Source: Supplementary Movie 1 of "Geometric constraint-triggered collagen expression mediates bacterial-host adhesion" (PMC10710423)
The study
The authors grow rat intestinal epithelial cells (IEC-6) as monolayers confined to micropatterned islands on polyacrylamide gels, add bacteria, and ask whether confinement affects how bacteria attach to the cells.

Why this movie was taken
It illustrates the force measurement, single-cell force spectroscopy with a fluidic force microscope (FluidFM). A hollow cantilever probe with a 300 nm opening holds one S. aureus bacterium by negative pressure; force on a cell is calculated from cantilever deflection. Printed headings and sentences name each stage. Frames marked GFP are fluorescence: S. aureus expresses GFP (green), and the probe is dark with a drawn white outline. Frames marked BF are bright field: a white outline marks the micropatterned cells, and the dark bar is the probe. Probe height shows as a change of focus. Methods give a piezo speed of 1 µm/s and a 30 s contact. No clock or scale bar is visible in the frames supplied; the playback rate is not stated.

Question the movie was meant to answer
How is the adhesion between one bacterium and a cell in a patterned monolayer measured, and what do the probe, bacterium and cells look like during it?

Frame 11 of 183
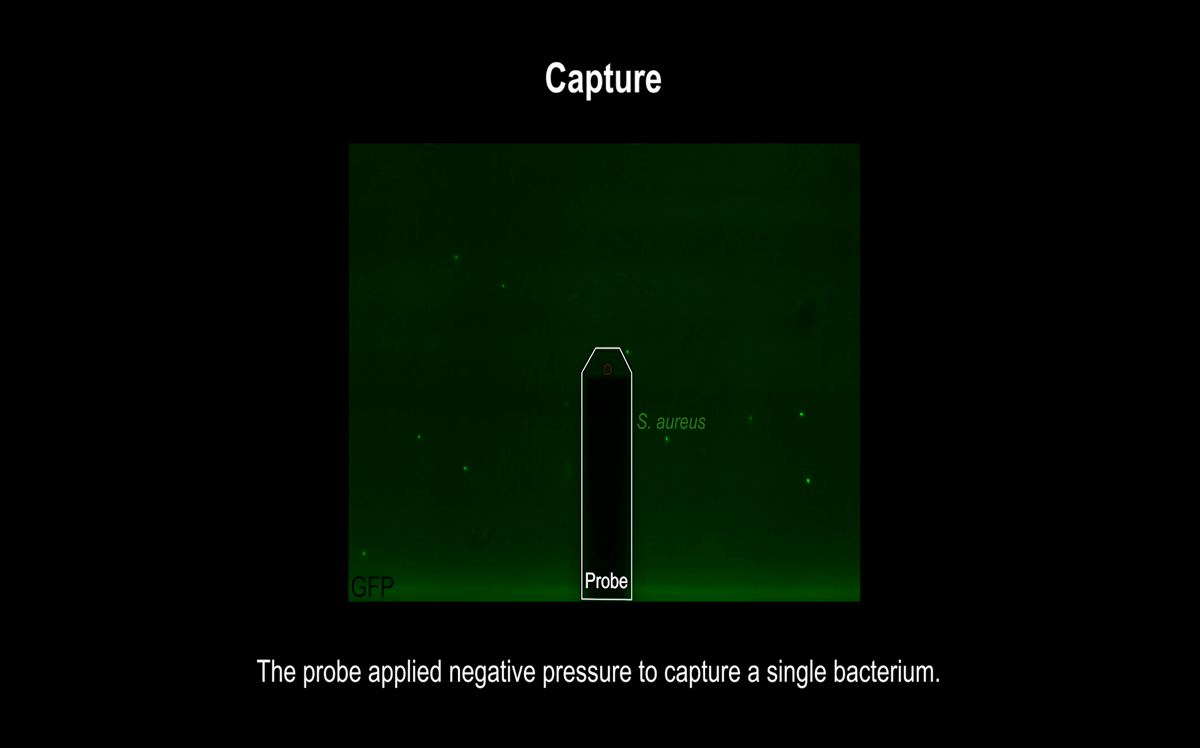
Staphylococcus aureus must hold on to a host cell before it can colonise or invade it, and this experiment measures how firmly one bacterium holds. S. aureus is a non-motile coccus about 1 µm across, whose wall carries adhesins; in other host cells, fibronectin-binding proteins bridge it to integrins through fibronectin. The partner here will be an IEC-6 intestinal epithelial cell in a confined monolayer, where crowding and tension could change the receptors, surface glycans or cortical stiffness the bacterium meets. Epithelial cells are already in view, though barely: faint outlines of narrow, curved rim cells and two lumpy clusters surround the probe, so the bacterium is probably being picked up just above an island. The hollow cantilever's 300 nm opening is narrower than a coccus, so suction should seat the bacterium on it without swallowing it. Pressing it onto a cell lets bonds form, and pulling away bends the cantilever until they break, provided suction outlasts them.

At present no bacterium is held by the probe. They appear as sparse, well-separated GFP points, some over the island and some over bare gel, and this spacing helps in picking up just one. Some are dimmer, probably because they lie out of focus. Whether any already rests on an epithelial cell cannot be told from this view. The caption announces capture, but the ring near the probe tip, probably marking the opening, holds no clear GFP spot. The nearest bacterium lies just outside the tip's edge, so capture is not yet evident.

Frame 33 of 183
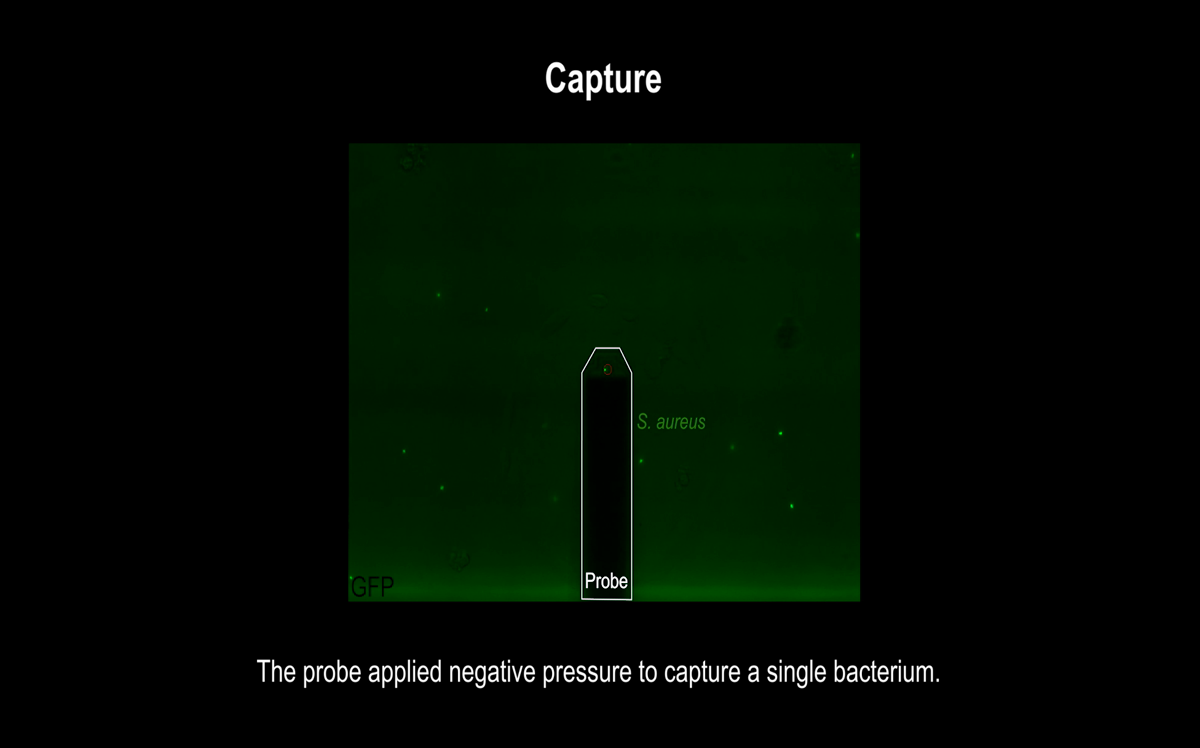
One S. aureus has been brought to the probe's opening, but it is not yet visibly held there. The coccus that lay just outside the tip crosses to the ring early in the interval. Its neighbours and a dark object shift by about the same amount in the same direction, so the operator probably moved the stage under a fixed probe; suction alone would draw in only the nearest cell. That the move ends at the ring supports reading it as the opening.

The bacteria also wander slightly relative to one another. For non-motile cocci this is probably Brownian motion or weak flow, with the cells suspended or only loosely settled. The targeted cell still shifts from one side of the ring to the other, so it is probably under the opening rather than sealed against it. Convincing capture would be this cell staying with the probe, in focus, while its neighbours move away or blur.

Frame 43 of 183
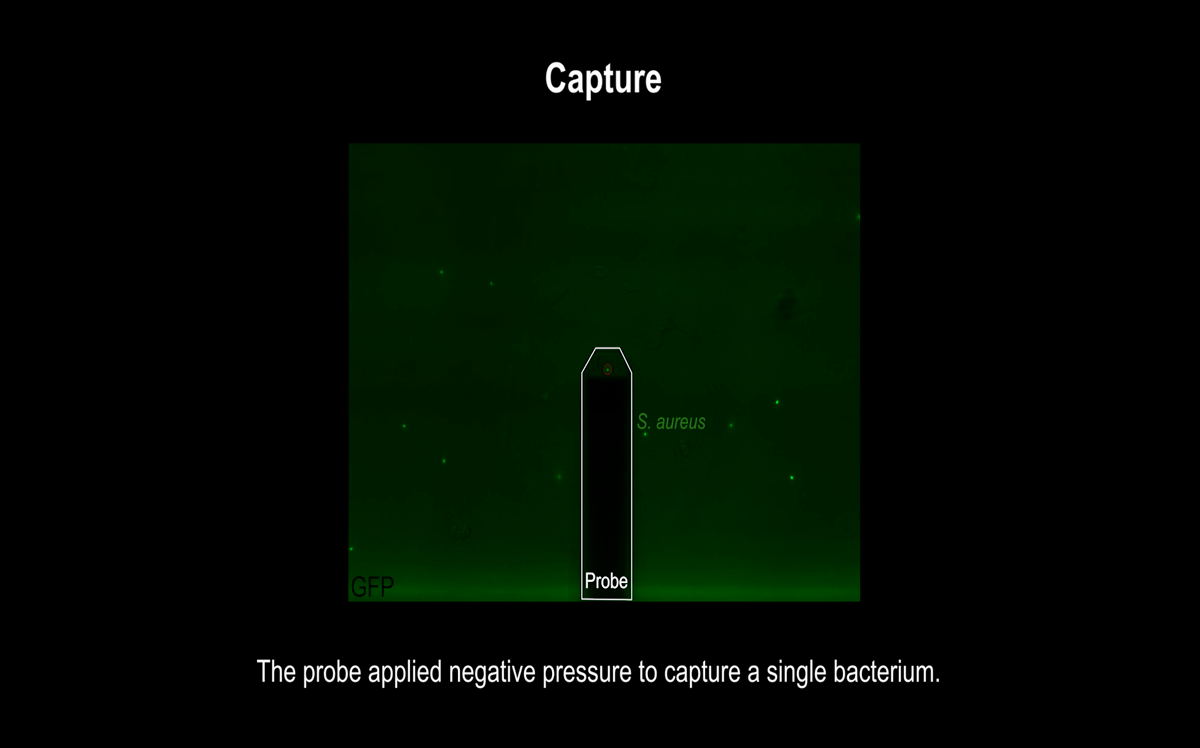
The coccus is now held on the probe, passing the test set earlier: it stays with the opening while its free neighbours move away. At first it is still loose, drifting to one edge of the ring and then being carried back across it when the whole field shifts sideways. It then settles near the centre and stops wandering. After that the surrounding bacteria, the dark object and the faint epithelial outlines move together several times, first one way, then back and well beyond, ending more than half a probe width away, and the centred cell follows none of these moves. Common steps fit a stage movement, since suction would draw cells inward toward the opening.

Negative pressure has probably pressed the cell wall against the 300 nm rim. The rigid peptidoglycan wall should resist being drawn in, leaving the outward-facing surface and its adhesins free to meet an epithelial cell. Nonspecific sticking to the probe could also contribute, and these frames cannot separate it from suction. As the coccus locks in place its GFP spot broadens and its peak falls by nearly half while its total signal changes little and its neighbours stay sharp. It has therefore probably been drawn up, or lifted with the probe, out of the neighbours' focal plane. Only one GFP spot is resolved at the opening, as a single-cell measurement needs.

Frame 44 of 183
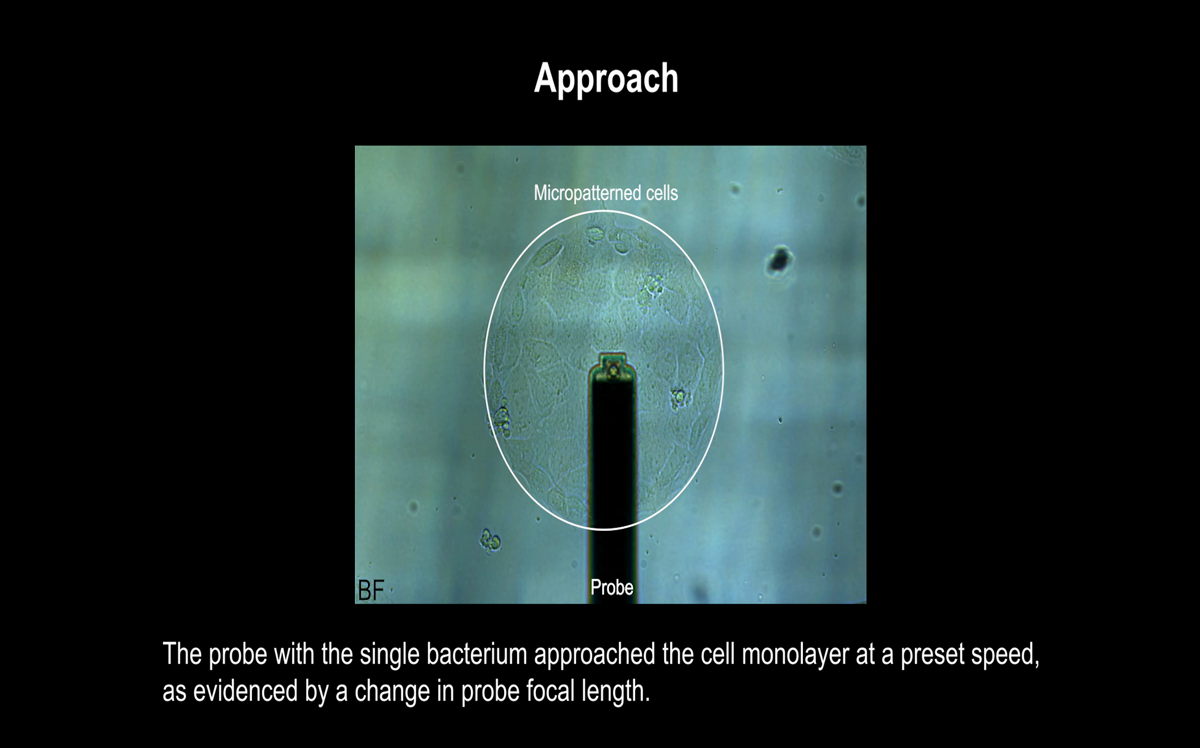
The host side of the adhesion pair now comes into clear view: IEC-6 cells form a confluent, single-layered sheet filling a circular island (the picture is stretched, so it looks oval), and the probe tip lies over its middle. The arrangement of rim cells and clusters resembles the faint outlines seen during capture, so this is probably the same island. The sheet stops at the outline, probably because the surrounding polyacrylamide carries no adhesive protein. Interior cells are broad and polygonal, while several rim cells are narrow and lie along the boundary even allowing for the stretch, as confined epithelia often do where cells have neighbours on only one side. In other patterned sheets, tension and traction also differ between rim and centre, so the cell chosen for contact could matter.

A few blebbed, grape-like clusters on the sheet are probably dying or extruded cells, and the probe avoids them. The movie has cut from fluorescence to bright field, so the captured coccus cannot be followed and its presence is inferred from the caption. One frame cannot show descent or contact, and the cells beside the tip look undisturbed.

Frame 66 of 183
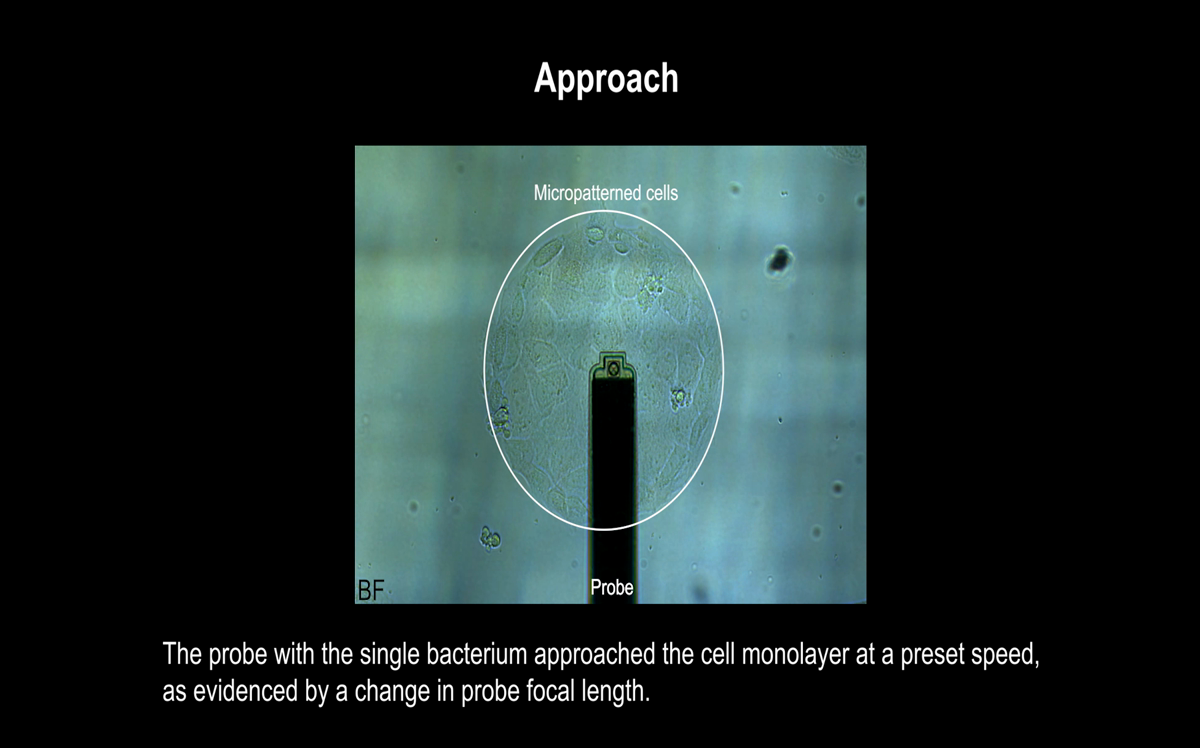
The captured coccus is probably being lowered toward the apical surface of an interior IEC-6 cell, but bonds between the two cannot yet be assumed. The probe tip sharpens gradually, resolving the structure around its opening, while the epithelial borders keep the same focus. This means the probe is moving down toward the plane of the sheet, and the objective is not being refocused. The tip hardly shifts sideways, so the bacterium should meet the cell chosen at the start.

The monolayer shows no response: cell borders beside the tip keep their shape. The blebbed clusters stay attached but are not inert. On the rounded cell beside one of them, an old bleb begins to shrink while a new small one swells nearby, so pressure and cortical tension are probably still at work in these failing cells, independent of the distant probe. A steady, slow descent should limit fluid drag and sudden indentation of the soft cell cortex. Adhesins act only over nanometres, far below what this focus change can resolve, so first contact would be read from cantilever deflection. The bacterium itself remains unseen in bright field.

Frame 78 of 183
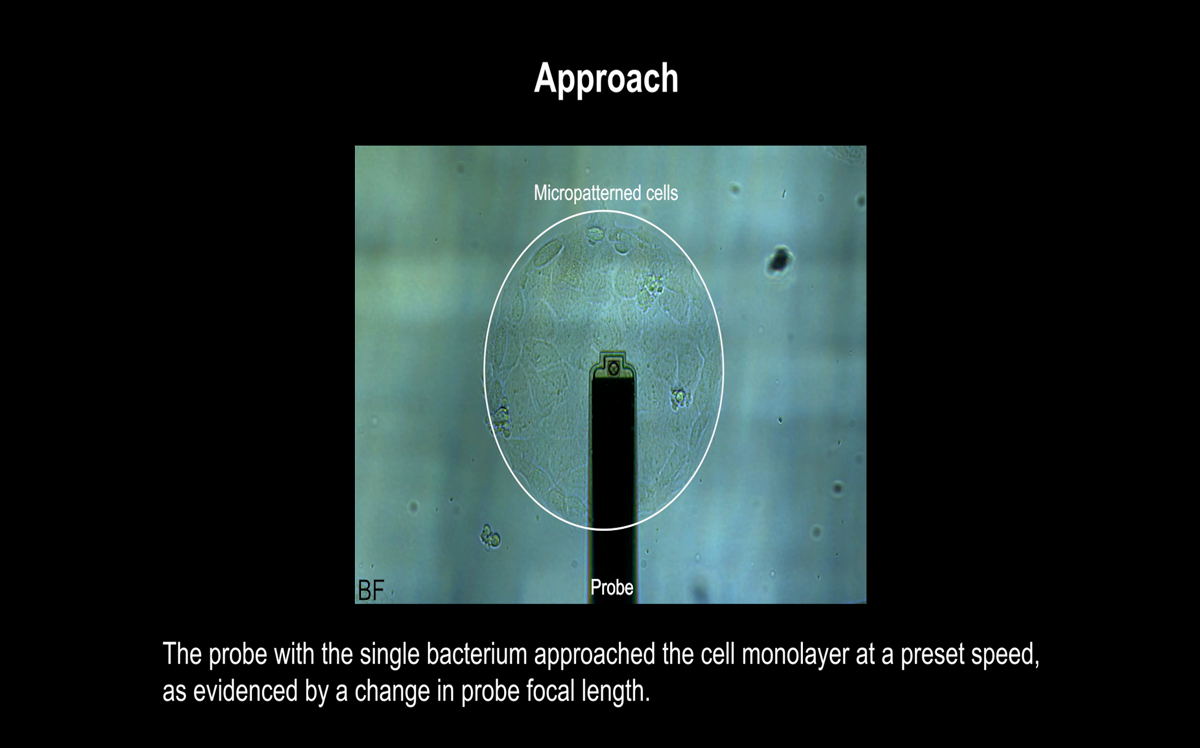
The bacterium has probably reached the interior IEC-6 cell in this interval. The probe keeps descending steadily over the same cell, its opening sharpening, and then halts abruptly about six frames before this one; after that its focus barely changes. A descent that stops sharply fits the usual design of such measurements, in which the approach ends when the cantilever bends by a set amount against the cell. Halting just short of the surface would look the same here, so contact is likely but not seen.

The epithelial sheet does not visibly respond: neighbouring borders keep their shape and the blebbed clusters stay attached, so the probe is not dragging or broadly denting the monolayer. A gentle touch could go unseen, because a coccus about 1 µm across would indent only a small patch of cortex, hidden beneath the tip. The first host structures it meets will probably be the glycocalyx and any short microvilli; IEC-6 cells are crypt-like and generally lack a mature brush border. That soft layer could hold adhesins away from membrane receptors until the probe presses, one reason to hold contact before pulling.

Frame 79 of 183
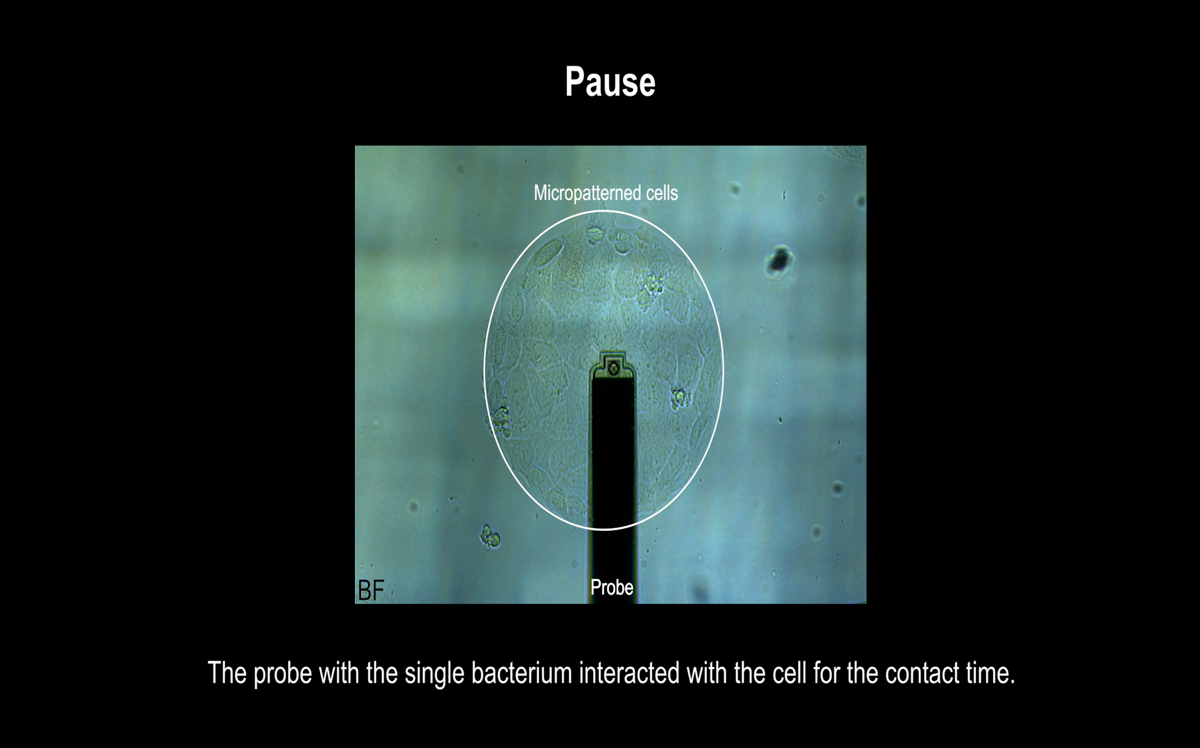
The coccus is now said to be resting on the interior IEC-6 cell, and the caption agrees with the probe's earlier abrupt halt, though contact itself is not visible. The probe's focus, the neighbouring cell borders and the blebbed clusters look unchanged from the previous moment, as expected if the final step onto the cell had already happened.

During the 30 s hold given in the methods, the bacterium is probably pressed through the soft surface layer while the cortex relaxes around it, enlarging the contact patch. Adhesins could then engage host ligands, and receptors diffusing in the membrane could add further bonds, so the later pull would test many bonds acting together. In human epithelial cells, staphylococcal adhesion depended on fibronectin and the syndecan partner CD9, while integrins mattered mainly for later entry [PMC10470606]. In other host cells, staphylococcal uptake takes minutes or longer, so the hold probably samples early attachment more than internalisation. None of this molecular activity is visible in bright field.

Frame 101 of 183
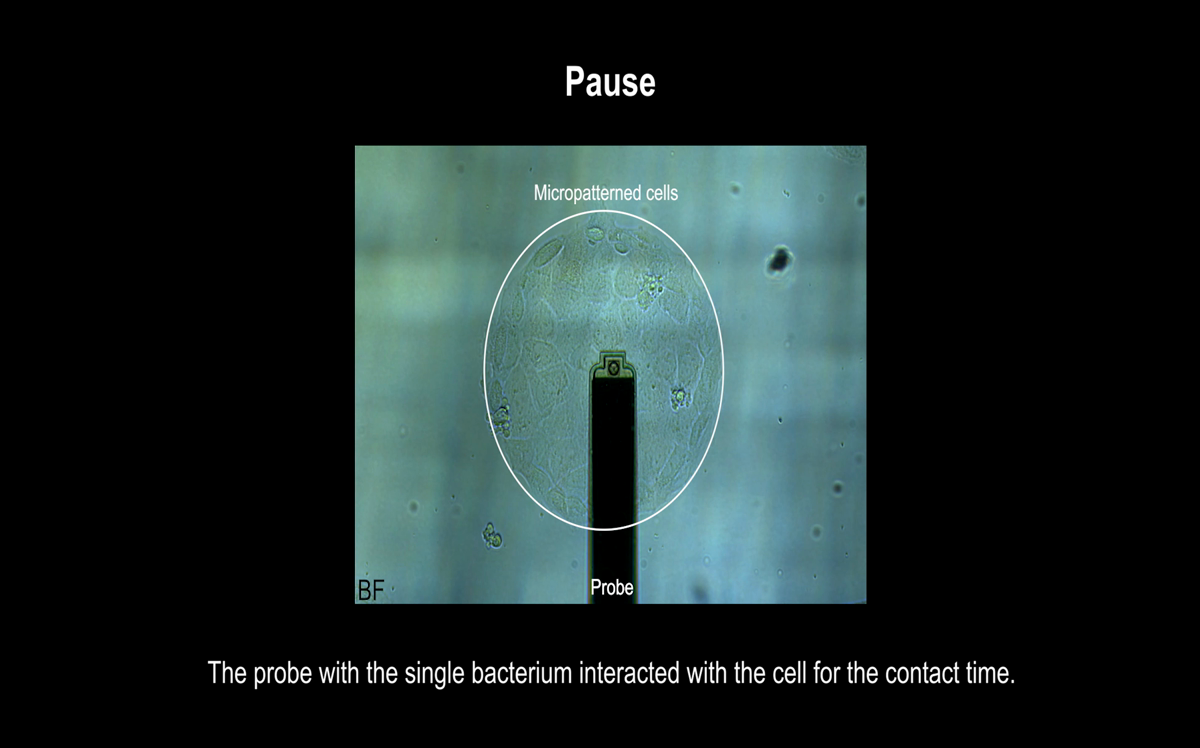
The coccus and the epithelial cell are probably still in their hold, and nothing near the contact visibly changes. The probe keeps the same focus and position over the same interior IEC-6 cell, so any bonds now forming are not being visibly sheared sideways or pulled upward before the measurement.

The neighbouring cells neither retract nor round up, and their borders stay in place, so the touch provokes no contraction large enough to see across the monolayer. That fits a load confined to a micrometre-sized patch of cortex, but a local actin response or calcium signal in the contacted cell would be invisible here. The only visible activity is in the blebbed clusters, which keep changing shape slowly, away from the probe; the same activity began before the touch, so it is probably not a response to it. The still image also cannot show whether adhesion is strengthening; only the force needed to separate the pair can test that. With no clock, how much of the 30 s hold has passed is unknown.

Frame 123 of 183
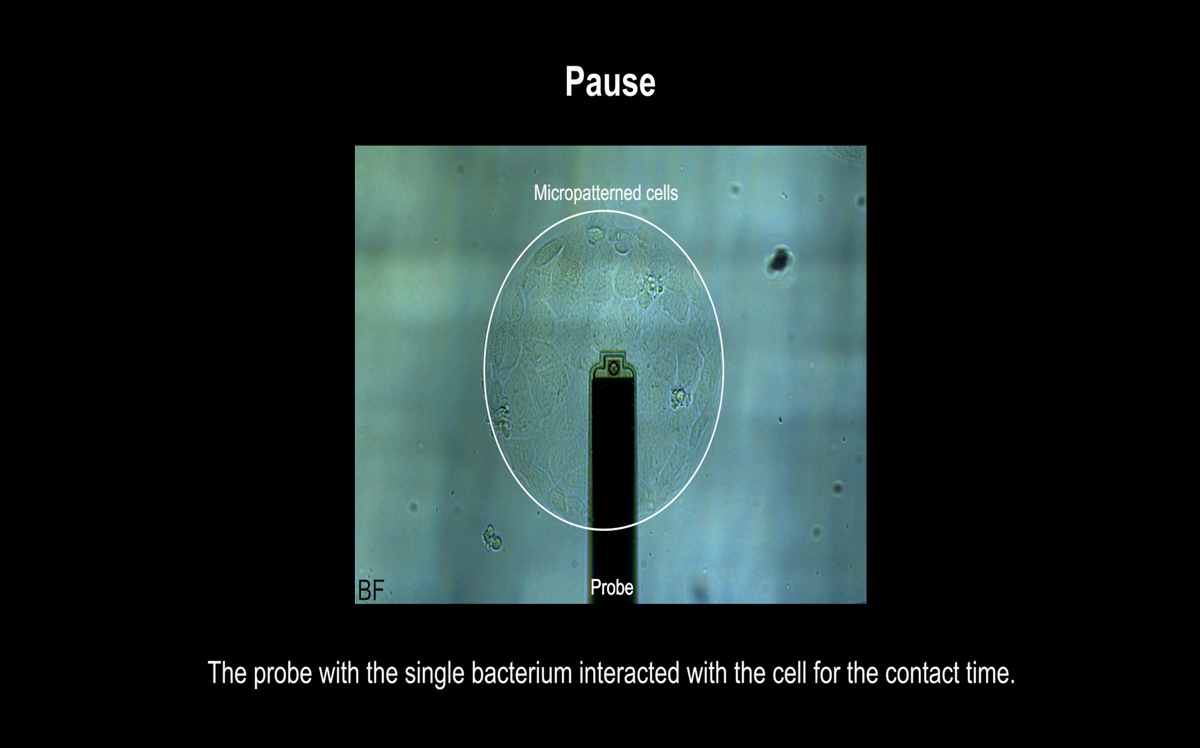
The coccus and the interior IEC-6 cell are probably still in their hold, with no visible change in either the probe or the sheet. The opening stays over the same cell at the same focus, so no lift-off has begun. The neighbouring borders and blebbed clusters also keep their places.

This stillness says little about the bonds themselves, but it does suggest the cell is a steady partner. Confluent epithelial cells usually crawl no more than a few tens of micrometres per hour, so over a 30 s hold the target should drift by well under a micrometre. Its own movement should therefore add little shear to the bonds. Slower changes within the contact, such as cortical relaxation or receptor clustering, remain possible but are hidden beneath the tip.

